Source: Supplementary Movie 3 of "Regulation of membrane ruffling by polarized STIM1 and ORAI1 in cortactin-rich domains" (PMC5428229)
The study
The authors ask whether STIM1 (a calcium sensor of the endoplasmic reticulum) and ORAI1 (a plasma membrane calcium channel), which together carry store-operated calcium entry, play any part in plasma membrane ruffling and cell migration. They compare cultured cells with and without these proteins.

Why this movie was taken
It is the unmodified, wild-type reference for comparison with knock-out cells. Human osteosarcoma U2OS cells on collagen-coated surfaces were transiently transfected with GFP-cortactin, shown here in greyscale (brighter means more GFP-cortactin signal). Cortactin is a regulator of the cortical actin cytoskeleton, used as a marker for following the cell edge. No drug was added; the medium was Leibovitz's L-15 with 10% serum, at 37 °C. Single-panel wide-field epifluorescence, one image every 3 s for about 10 min (206 frames). No clock or scale bar is visible in the frames supplied.

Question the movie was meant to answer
How do the cell edge and the GFP-cortactin signal there behave over 10 min in wild-type cells, how much do they change, and where?

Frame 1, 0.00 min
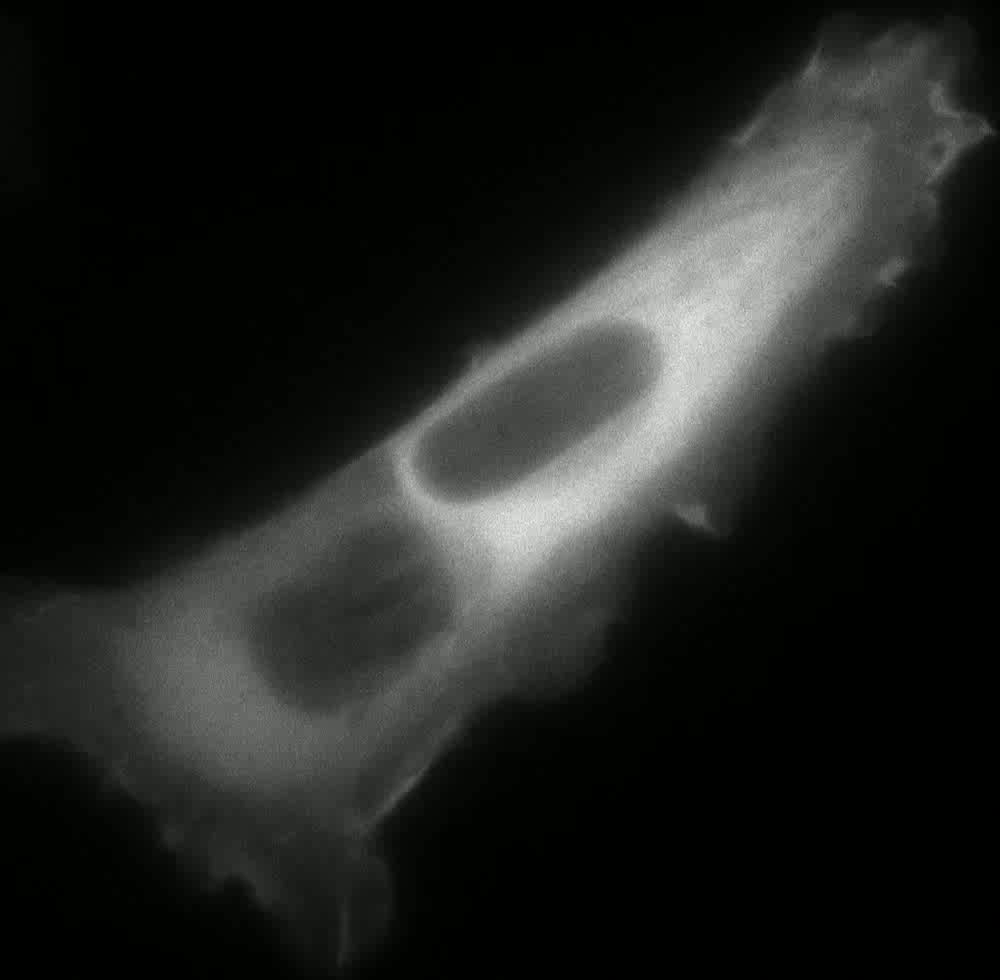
These U2OS cells move by pushing out thin, actin-filled lamellipodia. In other cells, Rac signalling switches on the Arp2/3 complex, which builds branched actin under the membrane, and cortactin binds and stabilises those branches. Where the protruding edge fails to hold on to collagen, it lifts and folds back as a ruffle. STIM1 senses falling calcium in the endoplasmic reticulum and opens ORAI1 at the plasma membrane; the study asks whether this entry pathway supports ruffling. Here both proteins are intact, so this movie sets the normal level of edge activity; it does not report calcium itself.

Two nuclei exclude much of the GFP-cortactin, and the step in brightness between them suggests two abutting or overlapping cells expressing different amounts, though a boundary is hard to trace. Most cortactin is in a cytoplasmic pool, which looks brightest around the nuclei partly because wide-field light sums through the thicker cell body. A smaller share is concentrated at the edge: in folded crests at the brighter cell's broad far end, in small patches along one flank, and in thin streaks on the dimmer cell's margin. The long opposite flank is smooth and nearly free of them. The cells therefore already appear to be ruffling locally, although one frame cannot show movement.

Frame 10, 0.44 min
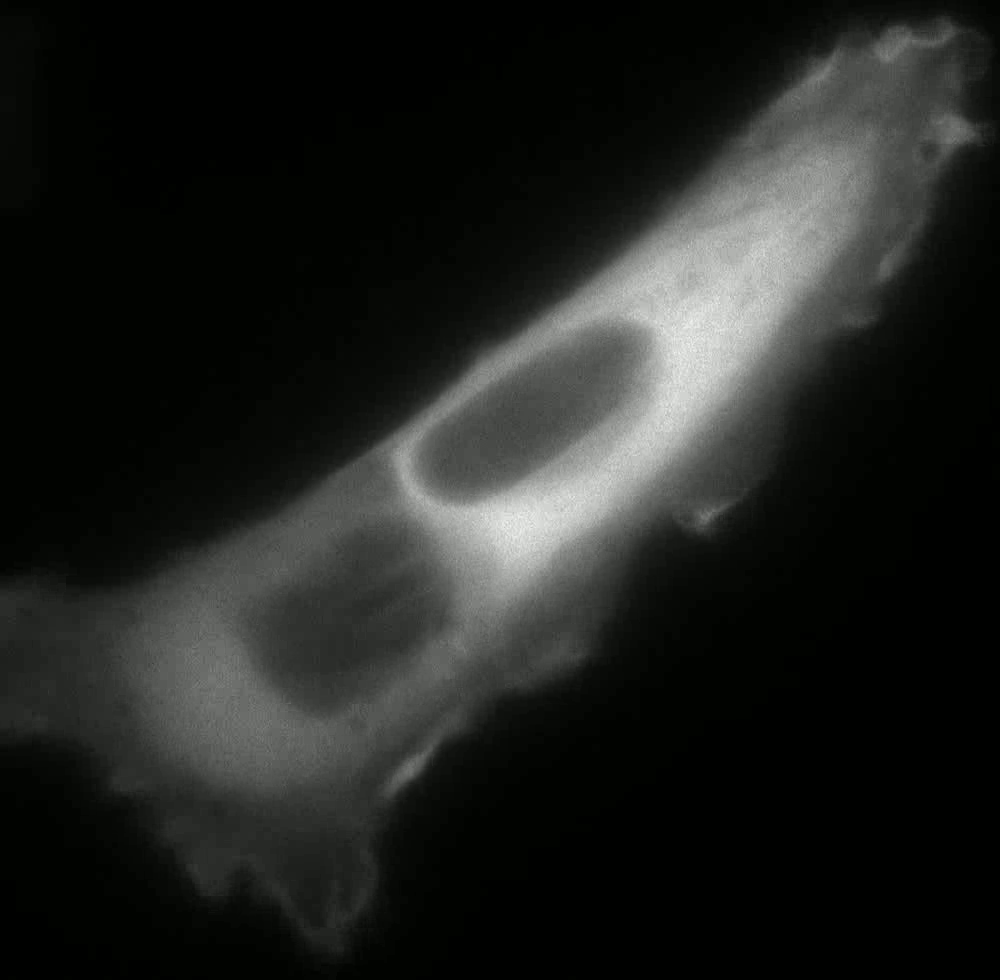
Both cells are ruffling: over 26 s they rebuild their cortactin-rich edges while nuclei and cell bodies stay almost still, so this is local actin turnover without net migration. At the brighter cell's far end, cortactin gathers into a scalloped crest along the tip from about 0.3 min, while the neighbouring pointed corner condenses into a compact patch beside a persistent dark spot, possibly a vesicle. On the active flank, one patch lengthens into a rim, and nearer the nucleus a spike gives way to a rim bordering a faint, widening lamella.

The dimmer cell's marginal streak shortens and thickens as its outer end draws in. The lobe beyond it narrows, its internal streak dissolves, and thin cortactin rims now outline both scalloped lobes, consistent with protrusion stalling and the edge folding back. Arp2/3-driven branching probably recruits cortactin to these sites, but a fold also brightens by stacking cytoplasm in wide-field light. The opposite flank stays smooth, so the activity remains spatially restricted.

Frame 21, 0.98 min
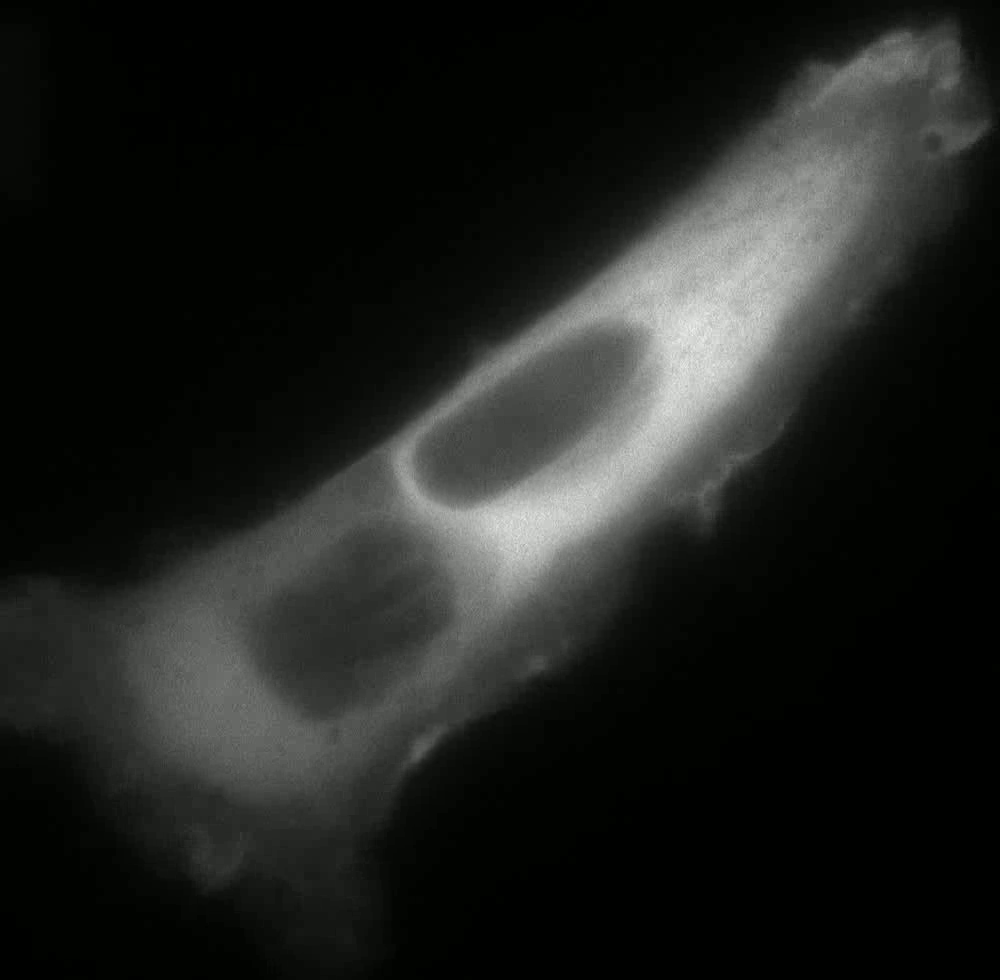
Ruffling gives way to renewed protrusion at both ends of the pair. The dimmer cell changes most: from about 0.63 min a faint, broad lamella spreads beyond its scalloped lobes, and by now their cortactin rims have mostly faded, leaving one folded crest. The narrowing noted earlier was therefore not a lasting failure of protrusion. Low cortactin in the new sheet probably reflects thinness, although a slightly out-of-focus edge could also hide a narrow rim.

At the brighter cell's far end, the lamella fills the notch between tip and corner. The tip crest broadens into a band behind the edge, as expected if a ruffle folds back, while the corner patch opens into a rim.

On the active flank, patches near the far end largely disappear, whereas the rim beside the nucleus lengthens and buckles. The dimmer cell's streak shortens further and its neighbouring bulge draws in. Sites thus turn over within tens of seconds, probably through cycles of branched-actin assembly and disassembly, while the nuclei barely move.

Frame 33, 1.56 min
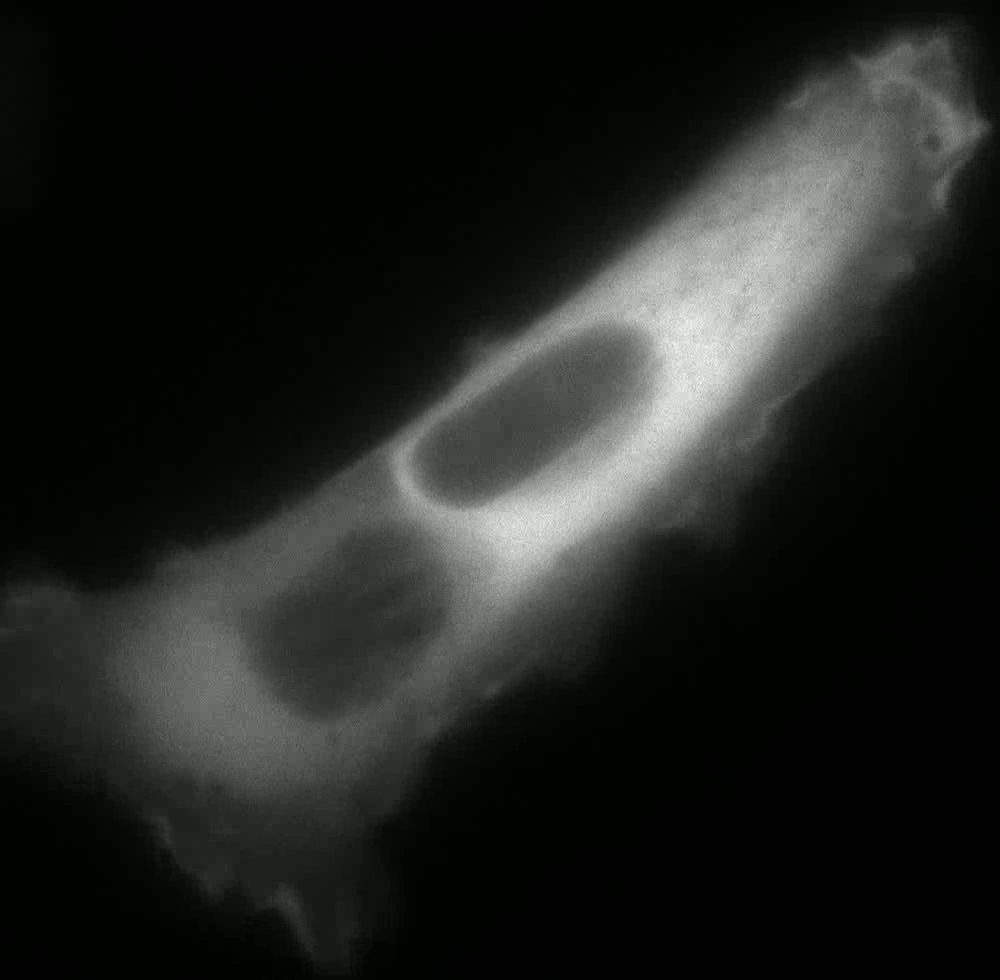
Ruffling resumes at the edges that had just protruded, as expected if new lamella that fails to stay attached folds back. In the dimmer cell, the old folded crest breaks up. From about 1.2 min cortactin gathers instead along the faint new sheet, leaving a scalloped rim and a bright streak along its pointed lobe. The streak on this cell's other margin fades almost completely.

The brighter cell reorganises its far end. The broad crest gives way to an arc set behind the edge and running to the corner, probably a fold moving inward, and from about 1.4 min a rim forms just around the corner, on the active flank. A second, separate patch of cortactin brightens further down the same flank by 1.56 min. Beside the nucleus, thin lamella now extends past the buckled rim, whose remnant lies behind the edge.

Small, faint protrusions also appear along the opposite flank, so it is quiet rather than inactive. The nuclei hold position, so branched-actin assembly is probably switching between sites rather than displacing the cells.

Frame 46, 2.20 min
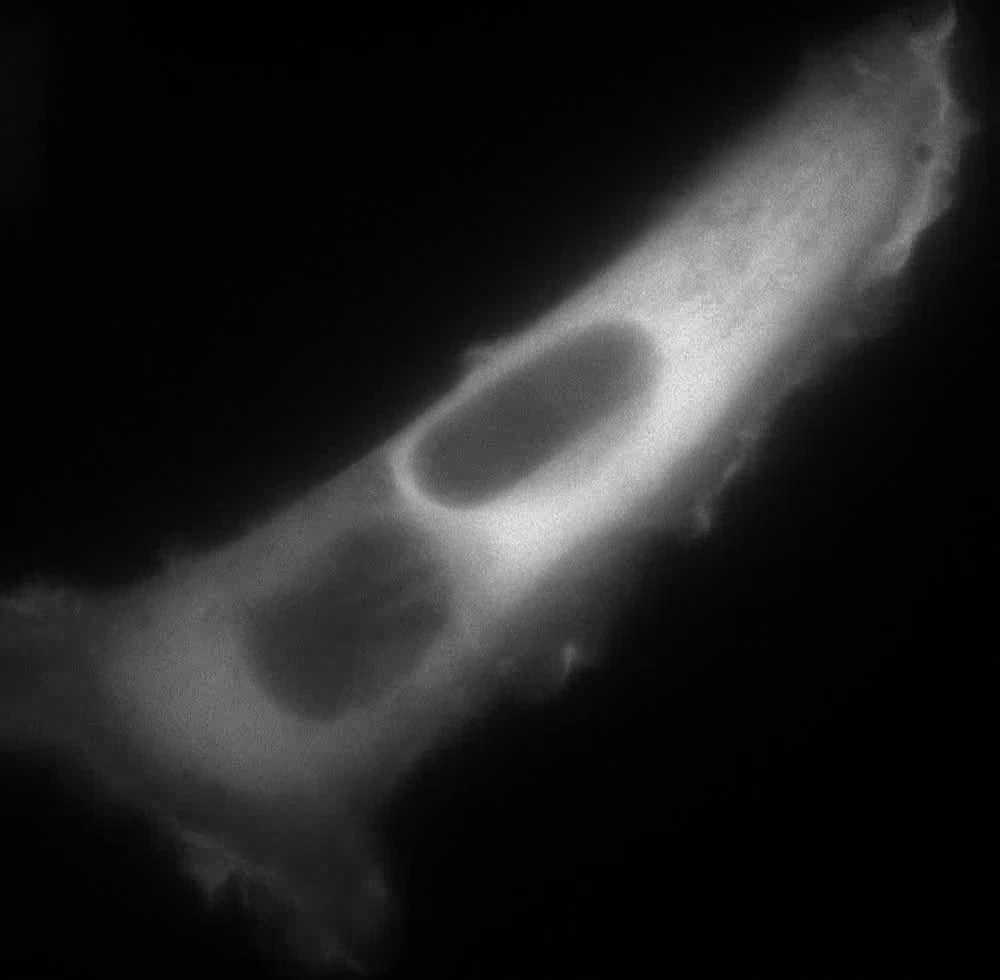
The brighter cell extends ruffling along its edge by joining separate sites. At 1.56 min one rim lay around the corner and a distinct patch sat further down the active flank. Both brighten and lengthen, meet by about 1.8 min as one thin line, and thicken into a folded band by 2.2 min, with faint lamella beyond its lower end. Branched-actin assembly therefore probably started at two places and filled the gap, rather than travelling as one wave from the corner. At the tip, the inner arc fragments while cortactin lines the concave margin between apex and corner, and the pointed corner blunts.

Beside the nucleus, the old buckled rim fades. The lamella that had passed it draws in, leaving a small cortactin-rich streak from about 1.85 min, and a second spike appears nearer the dimmer cell by 2.0 min. Both probably mark failed protrusions folding up.

The dimmer cell runs the opposite phase: its scallops join into one rim by 1.85 min, then mostly fade to a small crest as the lobe broadens. The nuclei stay put, so neighbouring sites cycle largely independently.

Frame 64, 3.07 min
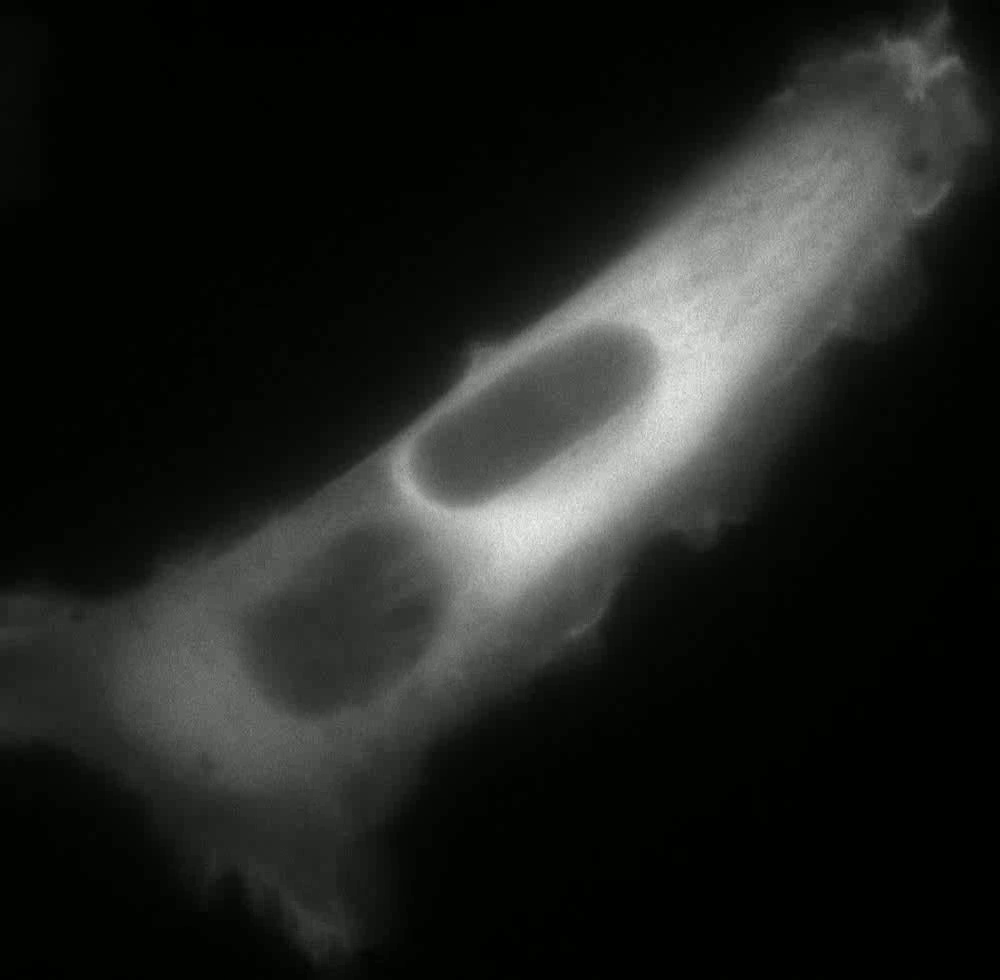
The brighter cell adds one more stretch to its ruffled flank, then replaces it with new protrusion. Between 2.34 and 2.44 min a thin cortactin rim appears almost at once along the whole margin of the lamella below the band, picking up a small patch already there. Its end nearer the nucleus then stays put until about 2.8 min. Ruffling therefore grows here in steps, over membrane that had already extended, with no steady sideways spread visible. The older band near the corner dims meanwhile, and by 2.93 min thin lamella has pushed past the fading rim. Only a short arc remains below the dark spot.

At the tip, cortactin condenses from about 2.6 min into a branched crest behind the edge, while a broad, faint lamella swells out beside it, probably as folds meet and the membrane re-extends.

Beside the nucleus, the old streak disappears by about 2.5 min and a scalloped lamella replaces it. The spike nearer the dimmer cell thickens, then opens into a thin rim. A small bump on the opposite flank rounds up briefly, perhaps a bleb.

The dimmer cell's lobe narrows, with cortactin shifting from its side crest to short streaks toward its point, suggesting partial retraction. The nuclei remain in place.

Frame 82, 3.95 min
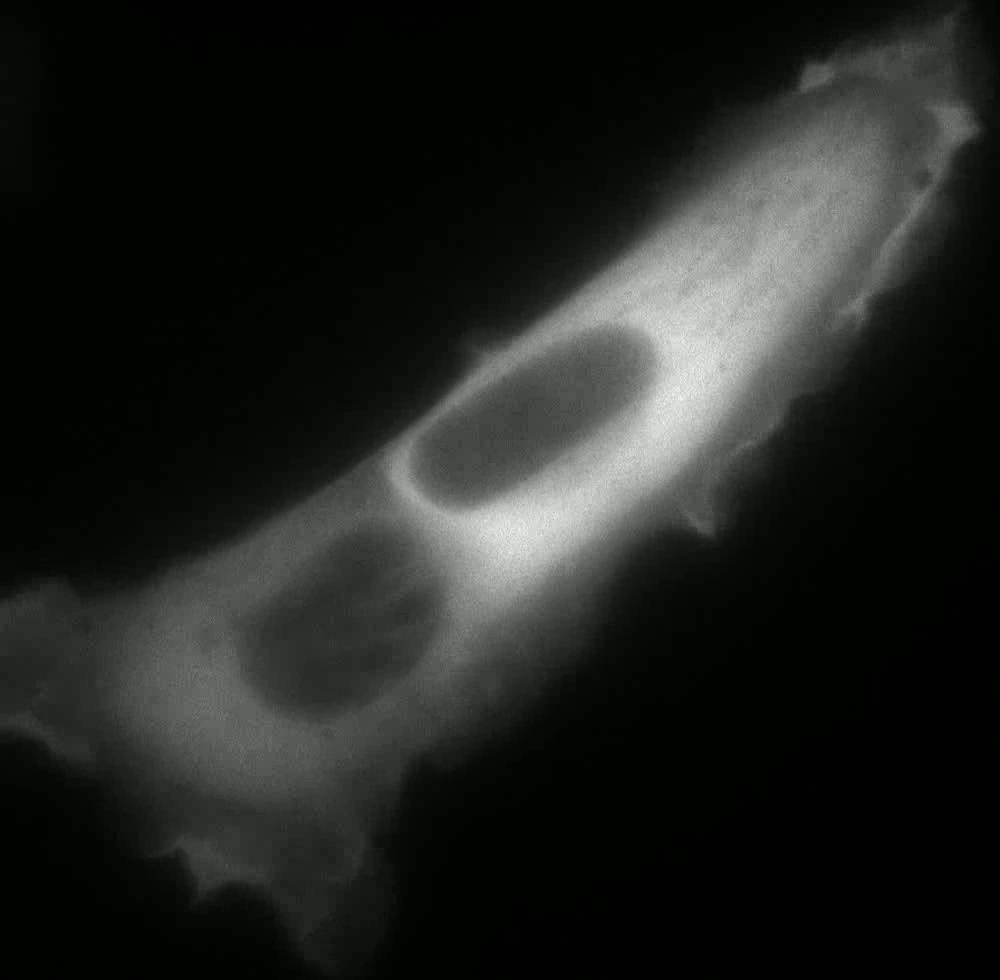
The brighter cell ruffles again along the flank stretch where the earlier rim formed, so a recently protruded site can soon be reused. Its lamella draws in from about 3.2 min. Cortactin then appears as a short line at 3.51 min, joins the corner by 3.66 min and reaches a separate patch further along by 3.95 min, when faint lamella already lies beyond it. Arp2/3-driven branching probably restarts as the sheet folds back, though folding alone would also brighten it.

Beside the nucleus, lamella curls into a compact fold by 3.37 min, then loosens into a point, while the rim nearer the dimmer cell disappears. The tip crest disperses as a thin sheet spreads and cortactin gathers on the shoulder toward the opposite flank. That flank's bump, round for about half a minute, flattens and nearly disappears by 3.7 min, then a faint new sheet extends at the same place by 3.95 min. A recurring small protrusion fits this as well as a bleb does.

The dimmer cell moves its rim to its lobe's shoulder and starts ruffling on its other lobe, while both nuclei hold position.

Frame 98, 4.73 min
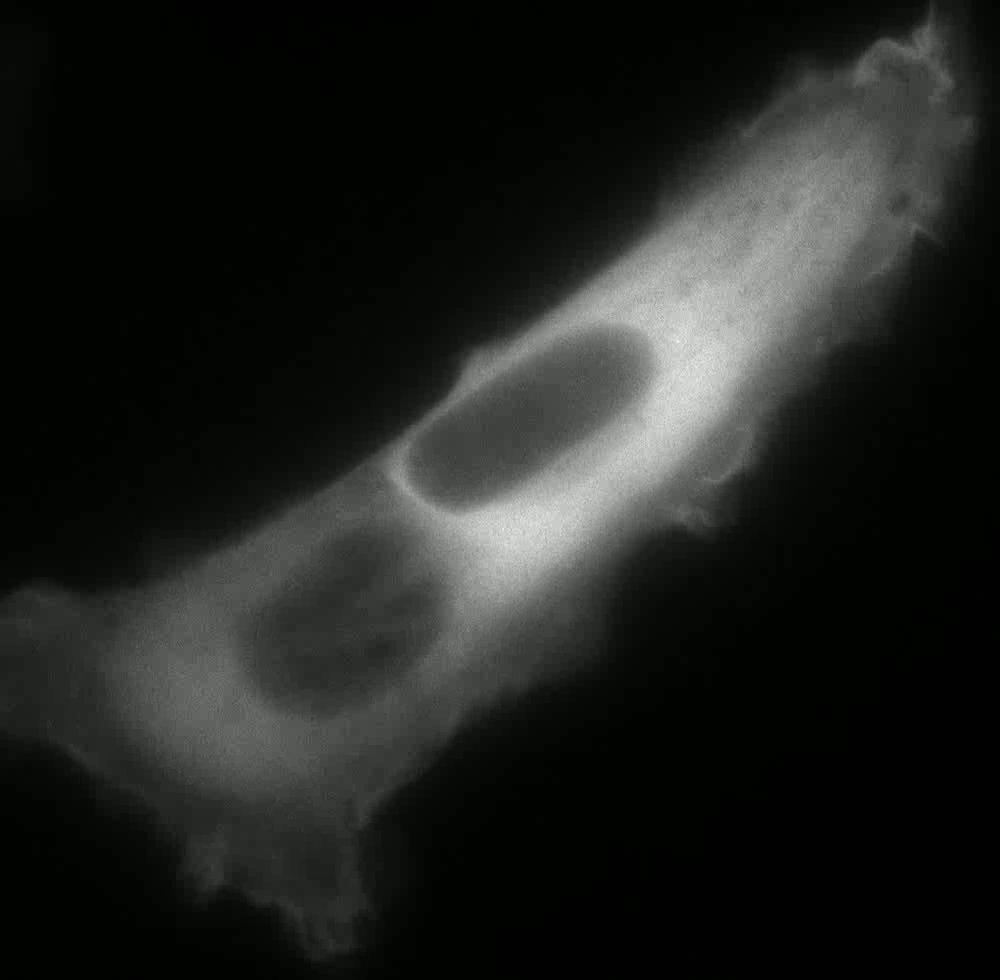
The brighter cell swaps ruffling for protrusion along its flank, while ruffling restarts at its tip. From 4.10 min thin lamella spreads beyond the flank's cortactin line, which breaks up by 4.34 min and leaves a short streak and then a spike near the dark spot. This repeats the earlier sequence, suggesting branched actin is dismantled in the fold as the membrane re-extends.

Beside the nucleus the order is the same. Cortactin-poor lamella spreads past a short line between 3.95 and 4.20 min, and only then does its margin gain a convex rim, visible by 4.24 and sharp by 4.34 min. The rim curls by 4.73 min, probably as the stalled edge lifts. The neighbouring point fragments.

At the tip, the shoulder patch spreads into a thin line along the opposite-flank shoulder by 4.39 min as lamella widens there. Cortactin collects at the apex from about the same time and forms an arched fold by 4.73 min. The opposite flank's small protrusion is sharp again from 4.15 to 4.44 min, then blunts, so the same site is being reused.

The dimmer cell loses rims from both lobes, and one lobe's point blunts and crinkles with cortactin, suggesting slight retraction. Both nuclei hold position.

